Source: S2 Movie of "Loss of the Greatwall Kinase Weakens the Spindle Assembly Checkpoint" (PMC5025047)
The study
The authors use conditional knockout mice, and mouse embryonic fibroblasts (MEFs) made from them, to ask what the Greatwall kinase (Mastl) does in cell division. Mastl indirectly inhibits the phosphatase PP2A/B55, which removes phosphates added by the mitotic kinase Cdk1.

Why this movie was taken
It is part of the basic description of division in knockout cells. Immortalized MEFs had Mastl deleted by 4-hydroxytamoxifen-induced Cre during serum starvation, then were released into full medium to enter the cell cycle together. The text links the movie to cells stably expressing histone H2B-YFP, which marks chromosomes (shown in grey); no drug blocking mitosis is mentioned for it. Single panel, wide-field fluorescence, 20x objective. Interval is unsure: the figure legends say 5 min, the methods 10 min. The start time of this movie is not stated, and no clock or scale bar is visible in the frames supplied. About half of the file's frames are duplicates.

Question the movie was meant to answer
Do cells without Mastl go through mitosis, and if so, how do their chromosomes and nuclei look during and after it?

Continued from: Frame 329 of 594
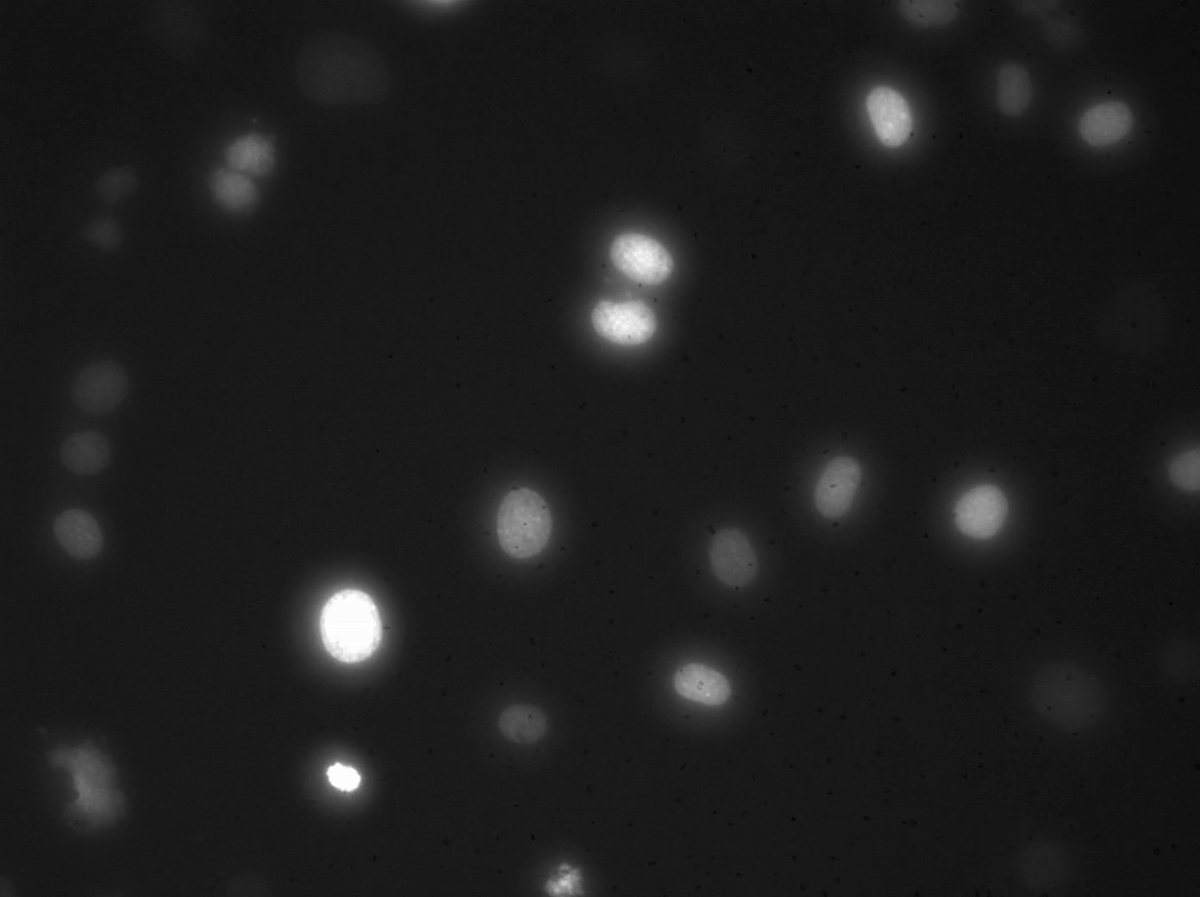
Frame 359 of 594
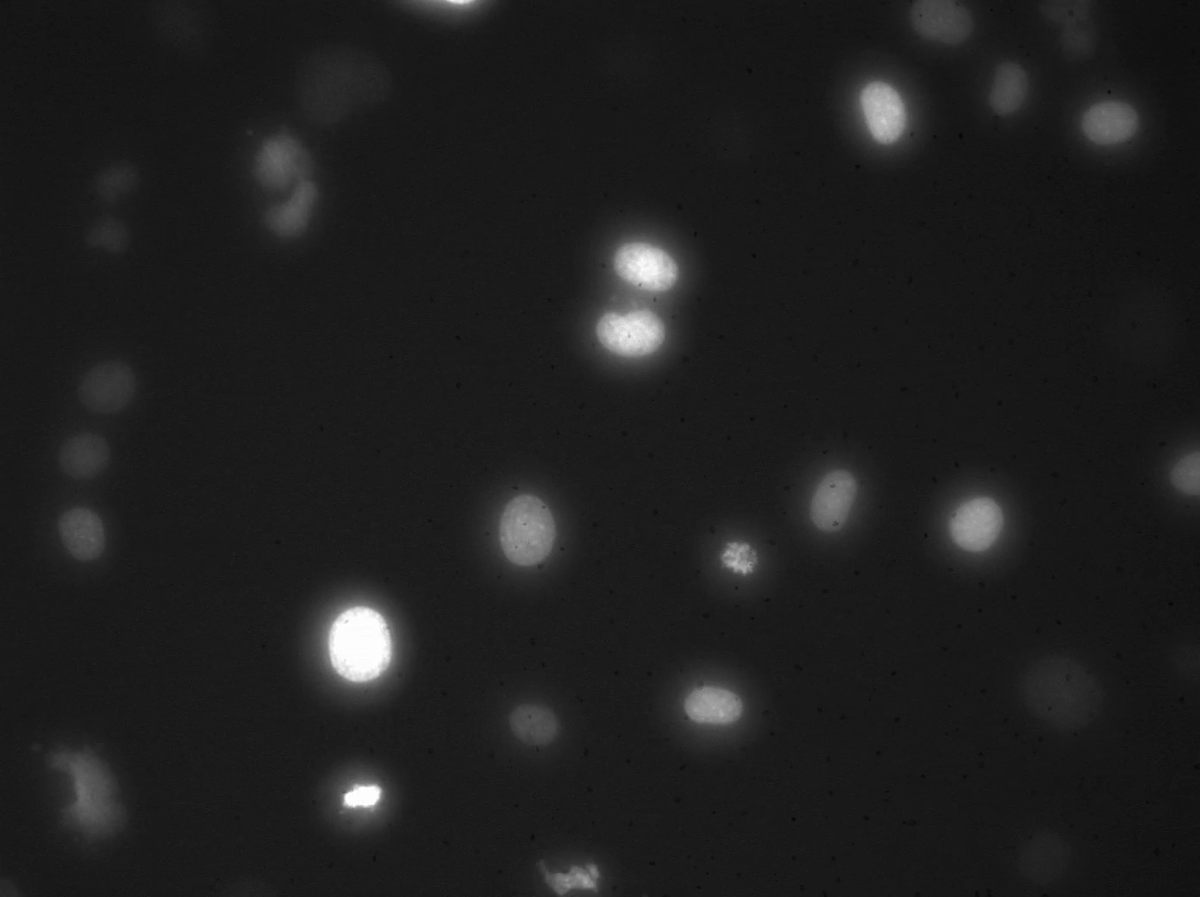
Another cell without Mastl enters mitosis. The dim nucleus right of centre stays smooth for most of the interval, turns mottled and rounder, then quickly collapses into a cluster with short projecting arms, resembling prometaphase. Cdk1 can thus still trigger rapid condensation and presumably envelope breakdown.

Two cells already in mitosis have not separated their chromosomes. Below the brightest nucleus, the compact mass turns and changes outline, ending as a ragged bar; the edge cell's chromatin spreads into an uneven chain of clumps. Delayed alignment with the spindle checkpoint holding anaphase is plausible, but saturation and cropping hide the details.

The large neighbour's daughters reassemble abnormally: the lower nucleus becomes a crescent cupping its rounder sister while remaining in contact. Chromatin trapped between them, uneven envelope re-formation or crowding could cause this. The bridged cell's C-shaped chromatin body persists, so it is not a brief telophase shape.

The first pair's notch deepens again, so its earlier shallowing was not lasting relaxation; fluctuating force or nuclear rotation fits better.

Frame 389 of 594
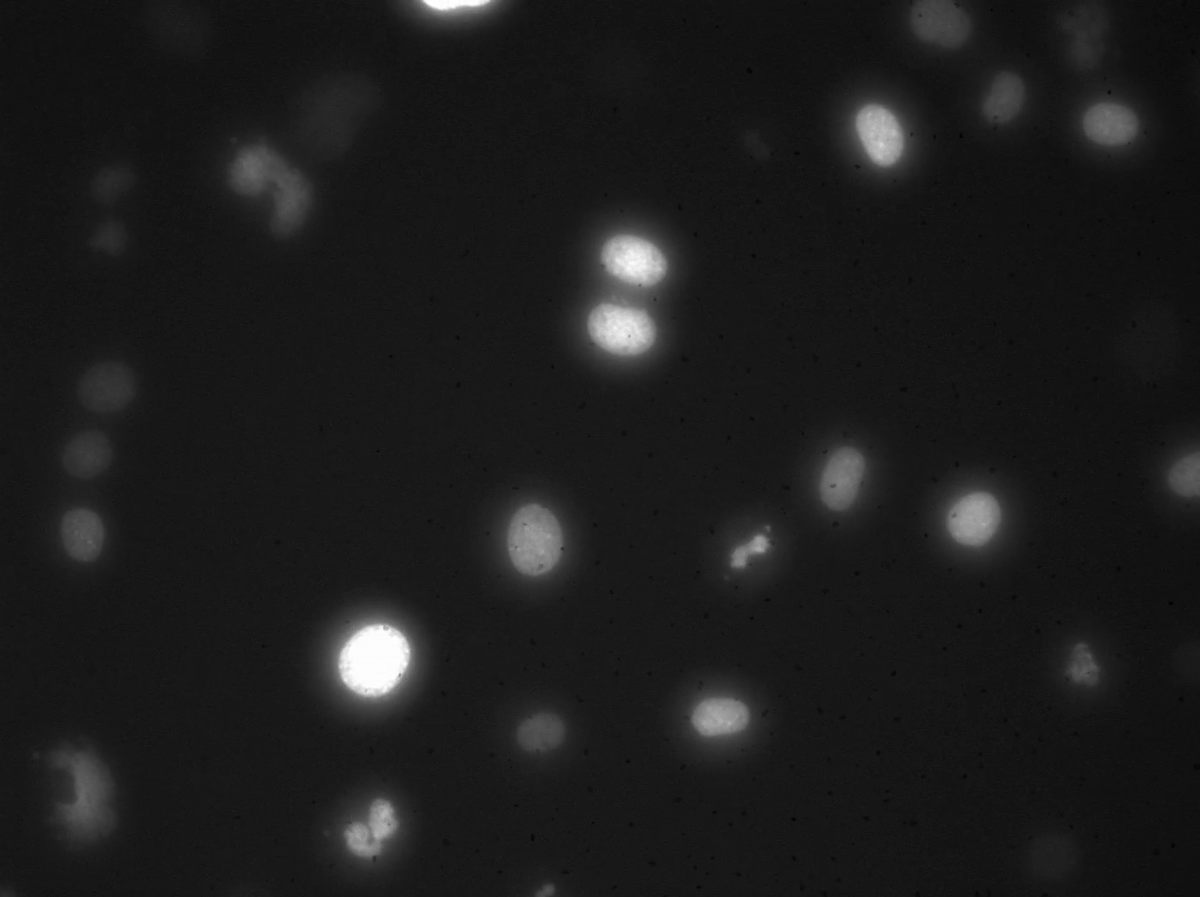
The cell below the brightest nucleus leaves mitosis without its chromatin parting cleanly. Its ragged bar stretches into two unequal lobes, then quickly swells and dims into abutting, lobed masses, still joined at their base. Decondensation has thus overtaken segregation, as would be expected if uninhibited PP2A/B55 strips Cdk1 phosphates early, though unresolved sister DNA could also hold the lobes together. It stayed condensed for roughly 37 frames, more than twice as long as the first two dividing cells, so it was not short of time in mitosis.

The prometaphase cell right of centre stays clustered for most of the interval, compacts, then abruptly stretches into two joined clumps with tiny H2B-YFP-positive bodies beyond them. I see no clear plate first, so it probably began anaphase with misaligned chromosomes, although a brief plate could have been missed.

Two weakly labelled cells enter mitosis. One, farther right, shrinks from a large smooth nucleus into a ragged cluster; the other, very faint and near the first pair, condenses and is already gathering into a short bar. The edge cell's clumps break into separate rounded bodies and largely leave view. The large neighbour's daughters now form a hook with no resolved boundary, perhaps overlapping or still linked.

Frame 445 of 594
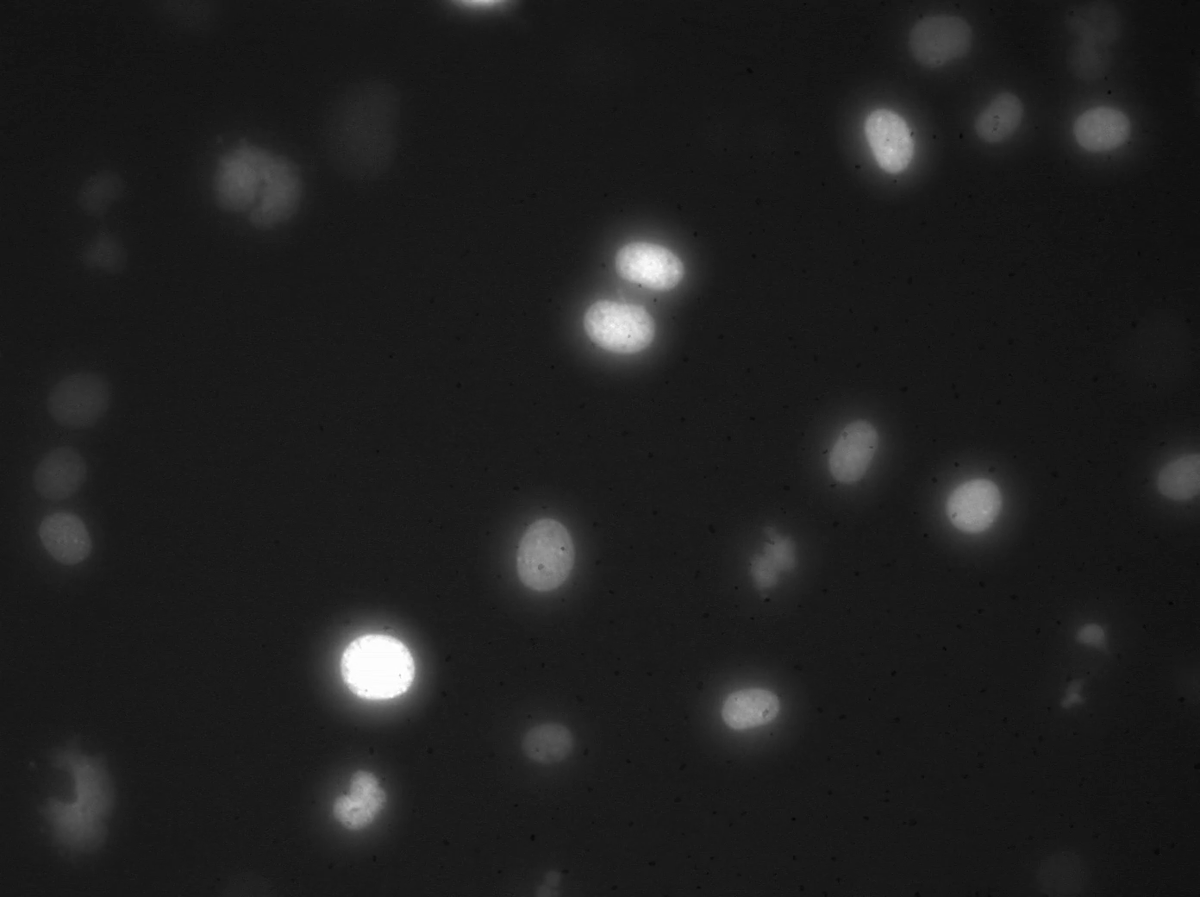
A very weakly labelled cell near the first pair shows the tidiest segregation so far: its plate splits into two parallel bars that move well apart within a few frames, with no bridge resolved, then dim and spread as two separate nuclei. It had condensed only about 14 frames before, so a fast and orderly mitosis is possible in this population well after the early divisions. Its signal is too faint to exclude a thin strand.

The weakly labelled cell farther right also aligns and separates its sisters widely, but untidily. Its ragged cluster tightens into a short, metaphase-like bar that persists for a while, then splits into two masses linked by a thin strand. They move about a nuclear length apart, but the upper becomes a compact cap while the lower stays smaller and pointed. The strand is probably bridging or lagging chromatin; unequal chromosome shares are likely, though viewing angle could exaggerate them.

In the cell right of centre, the clumps instead swell and dim almost at once and stay abutting, again fitting early decondensation. The tiny H2B-YFP-positive bodies lie beyond the outer ends of the masses, suggesting unaligned chromosomes left near the poles, which could become micronuclei.

Below the brightest nucleus, the lobes draw into one lobed nucleus. The large neighbour's hook closes into a rounded, cleft body, so nuclear reassembly is remodelling these shapes without visibly separating the sisters.

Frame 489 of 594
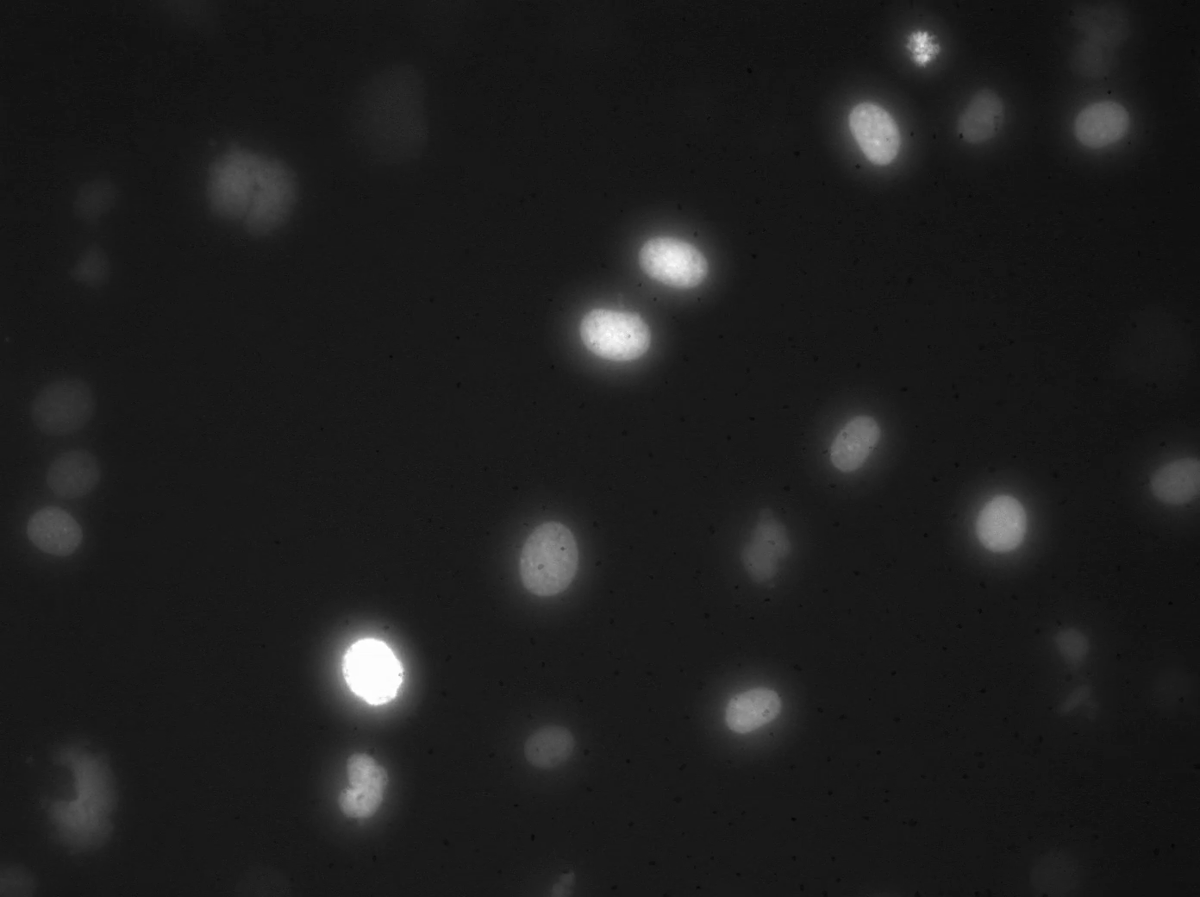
One more cell without Mastl has entered mitosis: the oval nucleus near the upper edge slips out of view, and chromatin returning there is a compact, granular cluster with short projections, resembling prometaphase. It is probably the same cell, though its condensation was not seen.

The recently divided cells are decondensing chromatin and rebuilding envelopes, but this does not correct faulty segregation. In the weakly labelled cell farther right, both sisters spread and dim; the upper becomes a small rounded nucleus, while the lower stays a forked sliver. Their linking strand is no longer resolved, perhaps broken or simply too faint. The cell right of centre fills out into one constricted, lobed chromatin body, fitting nuclear reassembly around unseparated chromosomes. The C-shaped, cleft and lobed bodies also persist.

The first pair's sisters move farther apart, and both are now smooth ovals. This weakens the idea of a lasting structural defect behind the notch and argues against a short, rigid tether, although a faint H2B-YFP-positive speck remains between them.

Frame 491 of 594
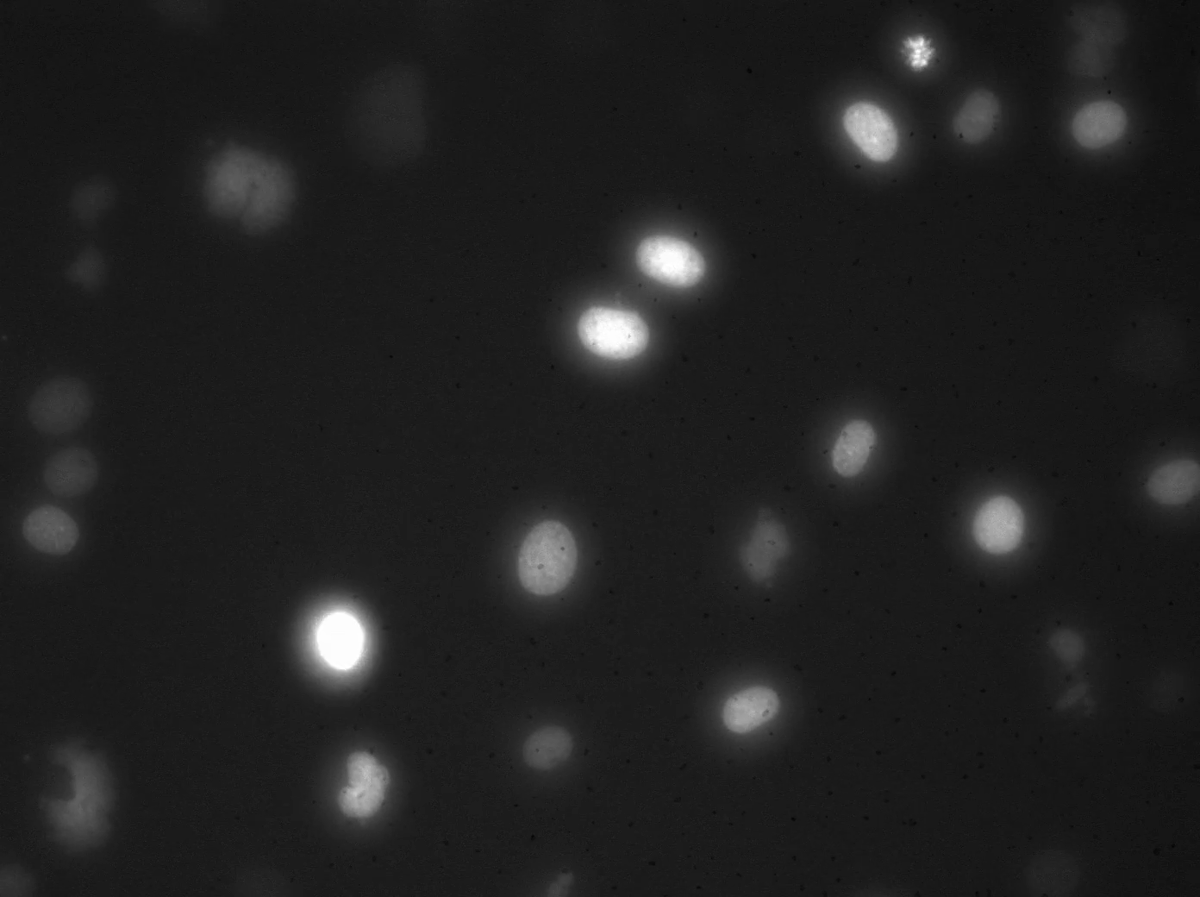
The most strongly labelled undivided nucleus is probably entering mitosis despite lacking Mastl. It had already been contracting, with a slightly ragged rim that could be chromatin condensing against the envelope in prophase. Within two frames it loses about another fifth of its apparent area and shifts by roughly four fifths of its own width, while its neighbours barely move. The sudden move fits a fibroblast retracting its adhesions and rounding up, which Cdk1 normally drives by remodelling adhesions and cortical actin.

The H2B-YFP signal is saturated, so individual chromosomes and the state of the envelope are hidden, and the smoother outline with a stronger halo may partly be the rounded cell leaving focus. Detachment or early death could look similar; a plate or separating sets would settle it.

The cell near the upper edge keeps its granular prometaphase-like cluster, with no plate or anaphase yet. The lobed, cleft and C-shaped bodies are essentially unchanged, as expected over so short an interval.

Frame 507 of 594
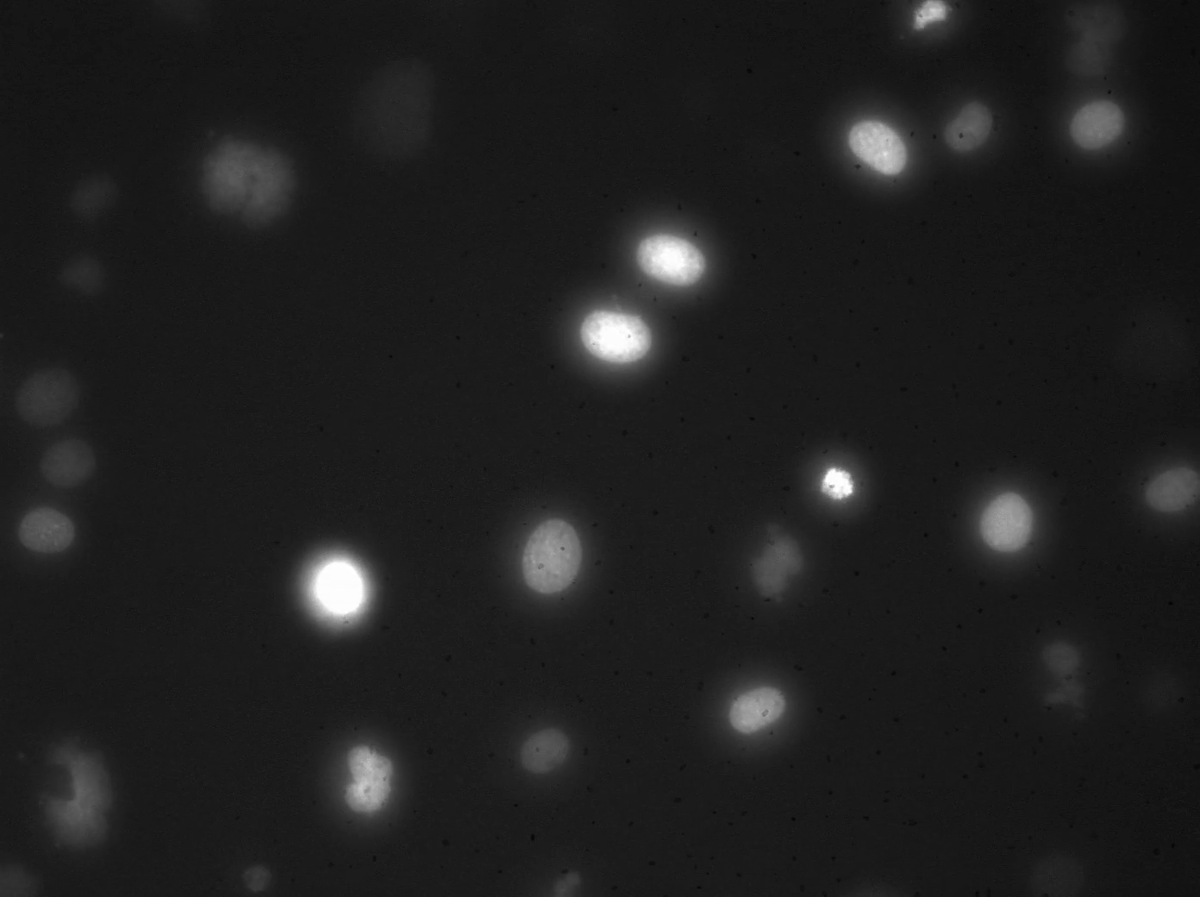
Another cell without Mastl enters mitosis, and quickly: the oval nucleus above the lobed body right of centre turns mottled, then collapses into a small, bright, ragged cluster of chromosomes. This again fits Cdk1 outpacing PP2A/B55 during condensation and presumably envelope breakdown. The cluster then tightens without forming a clear plate or separating sisters, so it is probably still in prometaphase. A very faint nucleus at the lower edge also contracts into a small, brighter, clumped mass, another probable entry.

The cell near the upper edge keeps its granular cluster for most of the interval, then its chromosomes draw into an irregular, elongated mass with a side projection. That could be incomplete alignment or the start of untidy anaphase, but it is moving out of view.

The most strongly labelled nucleus shifts further, then settles as a smooth, rounder body with no plate or separation. My suggestion of mitotic entry is therefore weaker; a rounded or detaching interphase cell is equally possible, as saturation hides its chromatin.

The lobed nucleus below it becomes more constricted, so reassembly has not smoothed it.

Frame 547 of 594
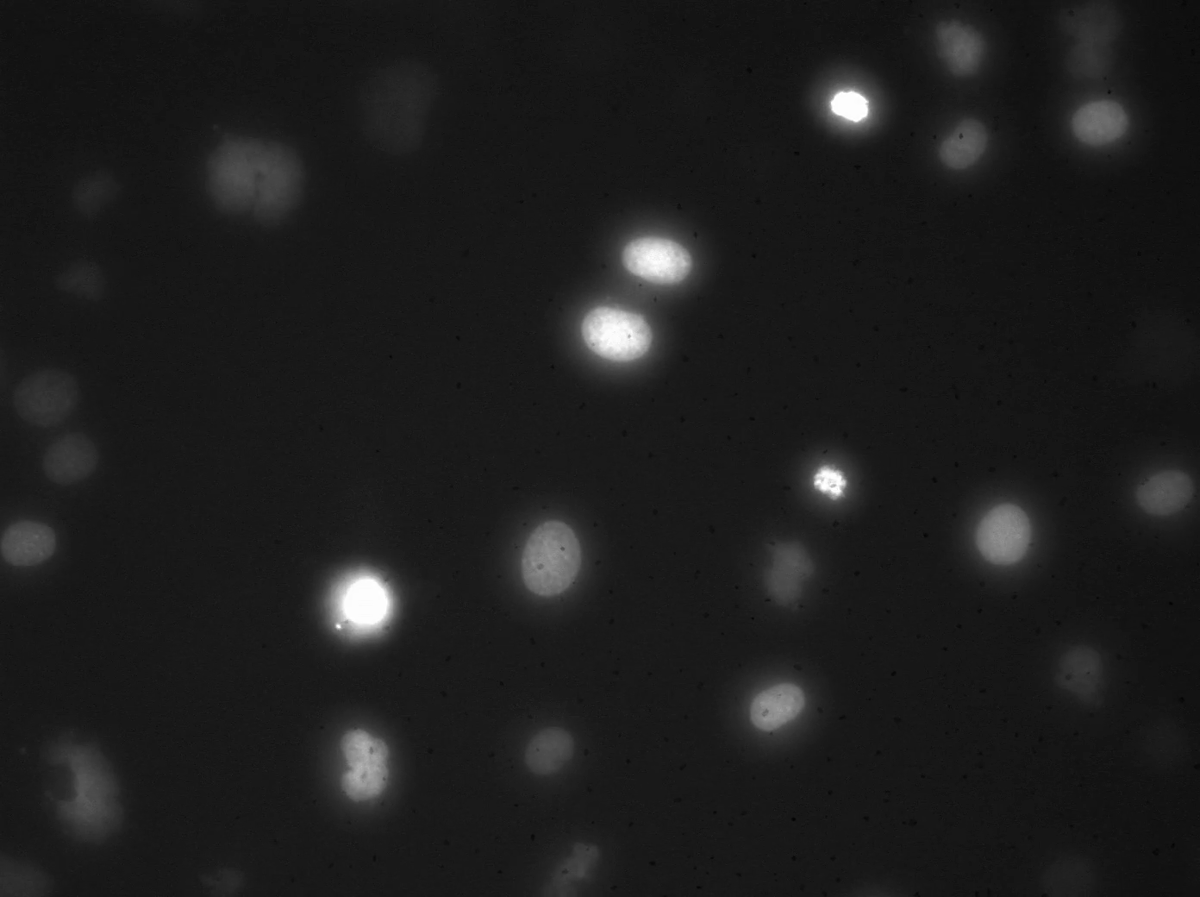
The cell near the upper edge leaves mitosis without visibly parting its chromosomes: its irregular, two-lobed mass swells and dims into one lobed nucleus. The very faint cell at the lower edge does the same, loosening from an irregular condensed mass into one ragged, dim body with no sister sets resolved. In both, decondensation seems to overtake segregation, as uninhibited PP2A/B55 might cause, although sisters hidden by overlap or the edge cannot be excluded.

In the weakly labelled cell farther right, the separated daughters come back together into one notched chromatin body. Cytokinesis has therefore probably failed or regressed, perhaps because trapped chromatin blocked it, though overlapping sisters could look similar. The wide separation I described was not lasting.

The cell above the lobed body right of centre keeps a granular, prometaphase-like cluster throughout, so not every mitosis without Mastl ends quickly; checkpoint-dependent delay over misaligned chromosomes is plausible. The bright oval nucleus below the upper edge becomes mottled, then abruptly collapses into a compact chromosome mass, another rapid entry.

The most strongly labelled nucleus contracts and acquires small H2B-YFP-positive bodies beside it, possibly unaligned chromosomes or fragments of a dying cell; saturation leaves this open.

